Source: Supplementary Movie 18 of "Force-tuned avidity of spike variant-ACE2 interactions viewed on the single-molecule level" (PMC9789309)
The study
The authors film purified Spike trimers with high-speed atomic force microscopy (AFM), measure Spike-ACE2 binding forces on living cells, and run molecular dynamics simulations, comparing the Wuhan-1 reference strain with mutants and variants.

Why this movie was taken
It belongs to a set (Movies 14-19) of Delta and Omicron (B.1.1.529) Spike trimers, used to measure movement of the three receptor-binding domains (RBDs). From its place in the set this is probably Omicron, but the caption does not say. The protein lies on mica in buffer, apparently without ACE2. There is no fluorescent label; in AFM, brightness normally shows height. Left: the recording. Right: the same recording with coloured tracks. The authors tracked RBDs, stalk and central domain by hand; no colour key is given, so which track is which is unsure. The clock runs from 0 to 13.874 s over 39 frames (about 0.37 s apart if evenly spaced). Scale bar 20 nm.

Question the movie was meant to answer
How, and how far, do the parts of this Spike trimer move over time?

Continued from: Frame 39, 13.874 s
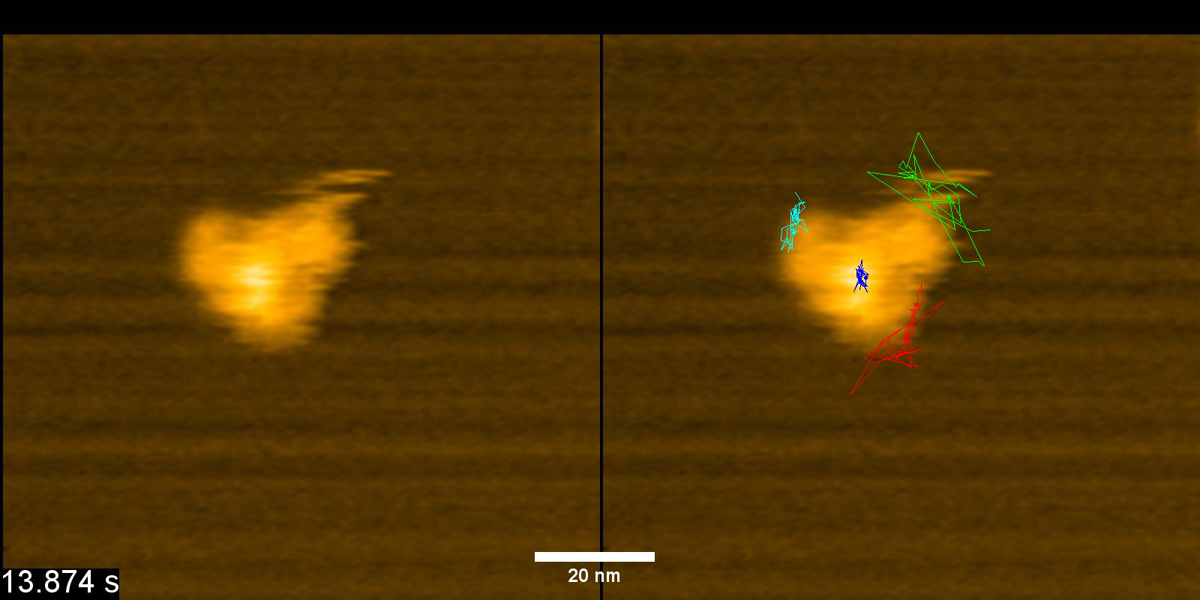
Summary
A Spike trimer joins flexible S1 parts, including the RBDs, to a stiffer S2 core and stalk. Here a single trimer, apparently without ACE2, flexes on mica around a persistent tall centre. Its three outer ends are probably RBD-bearing S1 arms, as in related AFM work where the stalk points up and the RBDs touch the mica (PMC13528683). It starts splayed, with two lobes and a side arm. The arm folds against the core by 1.095 s, reopens at 1.460 s and becomes a globule on a low bridge by 1.825 s. Between 3.3 and 4.0 s it sweeps about 50 degrees toward the upper lobe.

A loose lower part aligns into a stem at 4.381 s, folds back at 4.746 s, and probably swings around the lower end by 5.842 s before returning by 6.937 s. The upper lobe turns about 20 degrees away from the arm around 7 s and only partly returns. The arm folds again at 9.127 s, settles near the upper lobe from 9.858 to 10.588 s, then breaks loose. Its largest swings come at 13.144 and 13.509 s. Thermal motion and brief mica contacts probably drive this, perhaps helped by the tip.

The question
The movie answers this in large part. It shows how far the parts move: tracked positions span about 25 nm for the arm, 22 nm for the lower part, 10 nm for the upper lobe and 5 nm for the core, including image shift. Their ends average about 20, 13 and 15 nm from the core; related work gave 18 nm for Omicron BA.1 RBDs (PMC13528683). The arm pivots, extends and folds, with frame-to-frame steps up to about 15 nm relative to the core (13.144 and 13.509 s). The lower part steps up to 12 nm (5.111, 5.476 s). The upper lobe makes one lasting swing.

It does not label any domain, confirm the variant, or show whether any RBD is "up" or "down". Streaks show motion faster than a frame, so the tracks understate it.

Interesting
1. The folded arm recurs (1.095, 3.651, 9.127 s), always briefly. Weak arm-core contacts could favour this pose. Confidence is moderate for the recurrence, low for the cause. Dwell times from many trimers, at varied salt and tip force, would test it.

2. The upper lobe changes pose once: until 6.6 s it keeps one direction, about 16 nm long, then turns roughly 20 degrees away from the arm and shortens to about 15 nm for most of the remaining 7 s. One S1 arm may switch slowly between mica contacts while the others flex fast. Confidence is high for the change, low for the cause. Longer recordings, and trimers locked by disulphides, would help.

3. The arm frays before its three largest swings (frayed at 9.493, 12.778 and 13.144 s) and often regathers as a globule. Surface contacts may fail stepwise, with a flexible linker then carrying the domain. Confidence is moderate. Related work found that a mutant favouring closed RBDs stays closed on mica (PMC13528683), so adhesion alone probably does not force opening; varying tip force and mica coating would separate thermal release from pushing.

